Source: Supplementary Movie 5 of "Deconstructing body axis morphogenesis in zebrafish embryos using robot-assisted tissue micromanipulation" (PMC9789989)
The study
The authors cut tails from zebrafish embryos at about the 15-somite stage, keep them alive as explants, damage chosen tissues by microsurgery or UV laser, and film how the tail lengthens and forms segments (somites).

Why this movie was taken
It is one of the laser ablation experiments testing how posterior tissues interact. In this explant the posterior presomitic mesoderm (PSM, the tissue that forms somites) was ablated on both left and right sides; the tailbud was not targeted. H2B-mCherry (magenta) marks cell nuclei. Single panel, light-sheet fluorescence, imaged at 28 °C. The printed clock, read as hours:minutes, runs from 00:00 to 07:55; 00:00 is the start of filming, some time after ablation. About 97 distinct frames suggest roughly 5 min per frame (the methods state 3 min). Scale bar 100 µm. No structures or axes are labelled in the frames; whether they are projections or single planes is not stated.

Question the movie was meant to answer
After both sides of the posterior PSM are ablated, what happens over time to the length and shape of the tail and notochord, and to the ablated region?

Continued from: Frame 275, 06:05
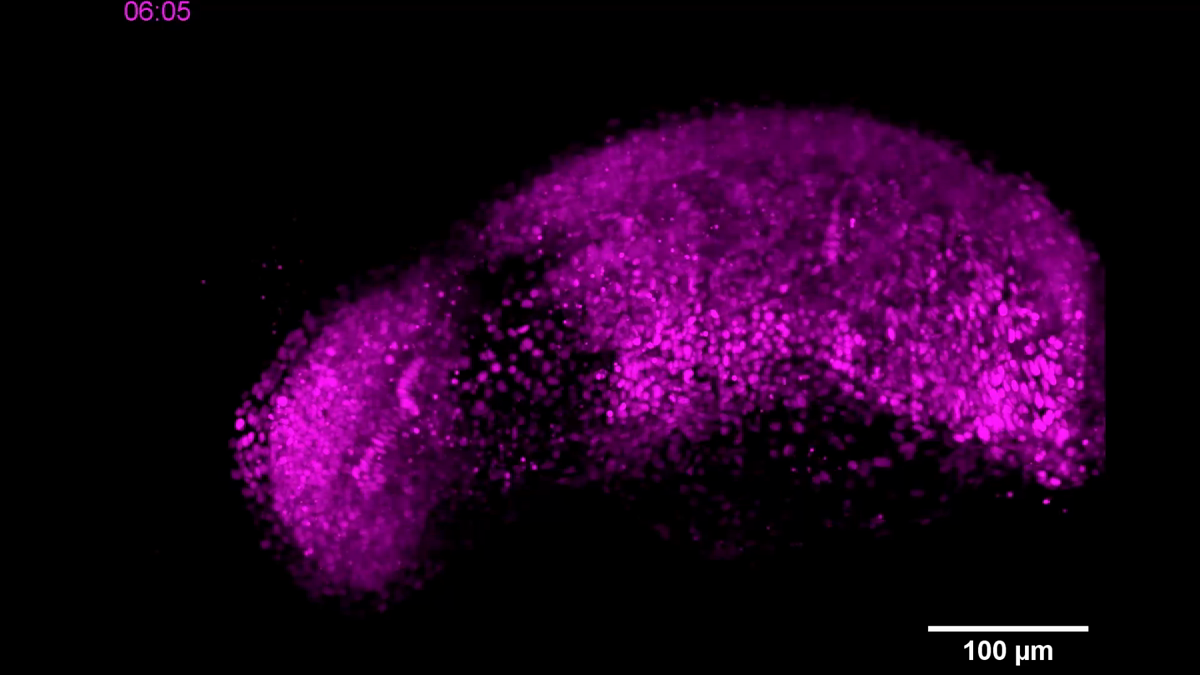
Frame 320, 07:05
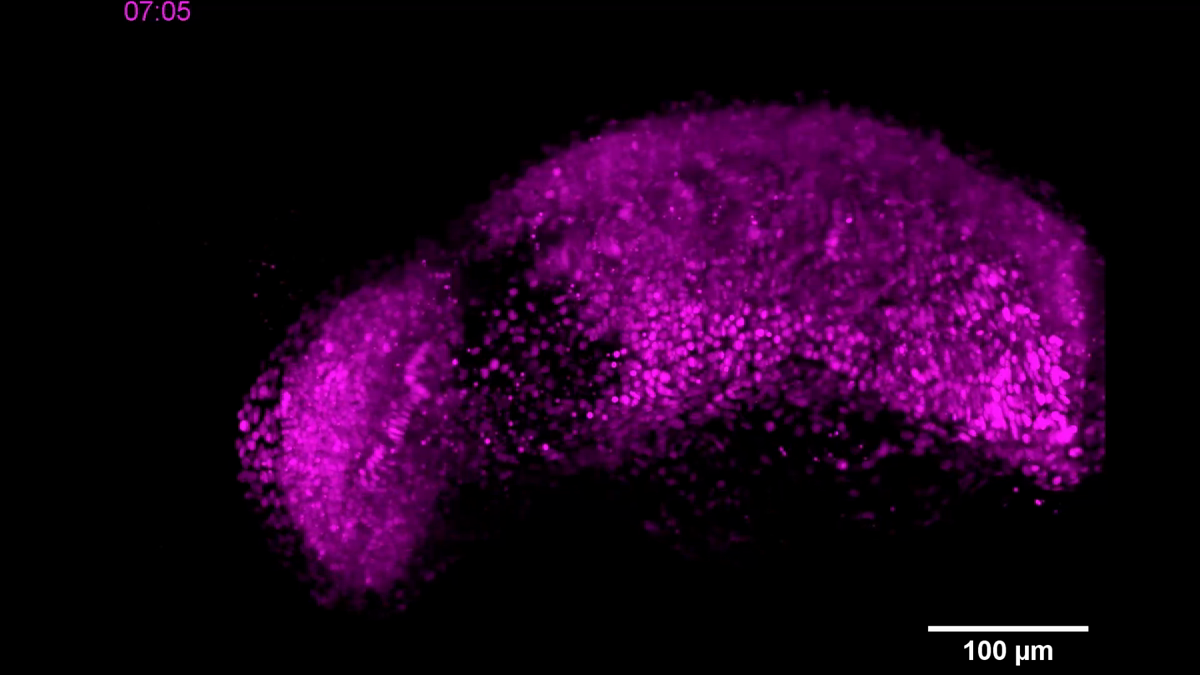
The rod in the tailbud, probably notochord, keeps organising but still fails to drive the tail outward. Its wider ventral cluster has become single-file, and the dorsal arc and ventral ladder form one nearly continuous, kinked column of flattened nuclei, about 95 µm long by 07:05, still angled to the trunk axis. A broad cluster that narrows as the column lengthens is good evidence for intercalation. Continuity also makes a separate structure such as floor plate less likely and fits a stack that buckles as it extends against resistance, though depth changes may still reveal or hide parts of it.

The tailbud tip changes in a different way: the outer skin stays nearly in place while the edge of the dense core recedes from it, widening the sparsely nucleated space from about 21 to 28 µm. A fin fold lifting off, fluid collecting under the skin or a compacting core could each do this.

The wound remains a weak link. Loose cells persist between tailbud and trunk in similar numbers, the dense margins do not approach, and the small nucleus-poor pocket stays beneath the bridging skin. The infilling cells have not rebuilt compact PSM.

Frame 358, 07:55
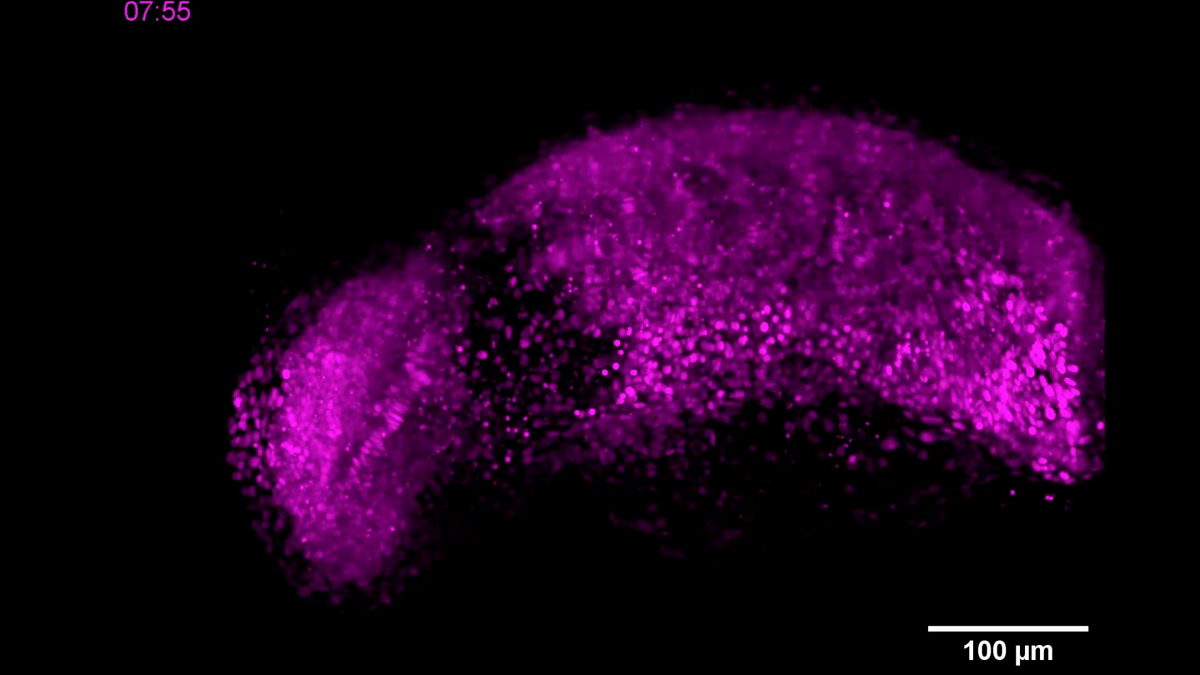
The tailbud keeps its probable notochord rod without turning it into axis elongation. The stack stays about 95-100 µm long. Its ventral ladder remains clear, and from about 07:30 a dark cleft along its posterior side sharpens and persists, consistent with a sheath or tissue boundary. The tight dorsal arc becomes blunter and less distinct, so the evidence for buckling weakens; some of that bend may depend on viewing depth. The tail tip moves only about 5 µm and the tailbud swings roughly 10 µm dorsally, while its skin stays about 28 µm off the dense core.

Loose cells persist in the gap, but compact PSM does not reform. The dense margins lie about 60 µm apart dorsally and 95-100 µm farther ventrally. By the end, the tailbud has organised locally, but remains bent and poorly coupled to the trunk. This is consistent with posterior PSM being needed for straight elongation, but it is weak evidence. In the same study, an unablated free explant grows from roughly 480 to 750 µm in 5 h, whereas an unablated one held in 2% agarose also stays curved and gains only 2-3% in 8 h. Mounting, collateral damage or poor explant health could therefore contribute here.

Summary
A zebrafish tail normally lengthens by coupling tailbud progenitors, paired PSM and an intercalating notochord. Here the posterior PSM was ablated and the tailbud spared. At 00:00 a nucleus-poor band about 60 µm wide separates the tailbud from the trunk. Over the first 70 minutes the tissue edges draw some 15-20 µm closer, then stop. Loose cells, probably surviving mesoderm or skin, occupy the ventral half by 02:00 and reach the dorsal pocket by 05:05; skin bridges the dorsal notch from about 02:50. No compact PSM returns. Meanwhile circled tailbud cells resolve, by about 03:50, into a ladder of flattened nuclei, probably notochord. The ladder grows from about 60 to 95-100 µm by 07:05-07:55 as its broad ventral end narrows to single file, which fits intercalation. The explant gains about 25 µm end to end by 02:00, while its trunk end lifts, so uncurling or rotation may explain much of this. From about 02:25 the imaged field cuts off the trunk end. Local tissue organisation therefore continues with little axis elongation.

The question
The movie answers this partly. The ablated region is colonised by sparse cells but not rebuilt (00:00, 02:00, 05:05, 07:55); its dense margins remain apart and the ventral trunk margin retreats. The tail stays curved and elongates little: from about 540 to 565 µm by 02:00, with no clear gain later, when totals are minimum values. The trunk notochord fades from view, so its length cannot be followed. A probable notochord rod forms and lengthens in the tailbud (03:50, 05:05, 07:55) without visibly joining it. In the same study, an unablated free explant grows from roughly 480 to 750 µm in 5 h, but one embedded in 2% agarose gains only 2-3% in 8 h and buckles its notochord. How this explant was held therefore matters, and PSM loss cannot be separated from mounting, collateral damage or poor health.

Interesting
1. The tailbud assembles its rod without visible contact with the trunk notochord. A companion Her1-YFP recording, probably of this explant because its drift matches, shows trunk-edge Her1 disappearing by about 01:10 but a Her1-positive domain beside the rod from about 02:50. Spared progenitors may thus intercalate alongside surviving PSM-like cells. Recovery has a precedent: after progenitor ablation, zebrafish can re-form posterior notochord [PMC8327291]. I am fairly confident of the stack, less so of its identity and isolation, as bleached notochord could cross the gap. A notochord reporter with full-volume tracking would test this.

2. Skin nuclei at the tailbud tip separate from the dense core, from about 10 µm at 04:05 to 28 µm at 07:05. Skin also lifts off the tail in the unablated explants, so a normal fin fold is likely, though fluid or a shrinking core could contribute. Confidence is good for the separation, moderate for its cause. A skin membrane marker and core volume measurements would help.

3. The gap is not simply empty. The Her1-YFP recording shows a diffuse glow in the ablated zone that contracts to a patch by the trunk margin and persists to the end. It may be dying or autofluorescent tissue that blocks compact refilling. Confidence is low; a death marker and an unlabelled ablated control would test it.

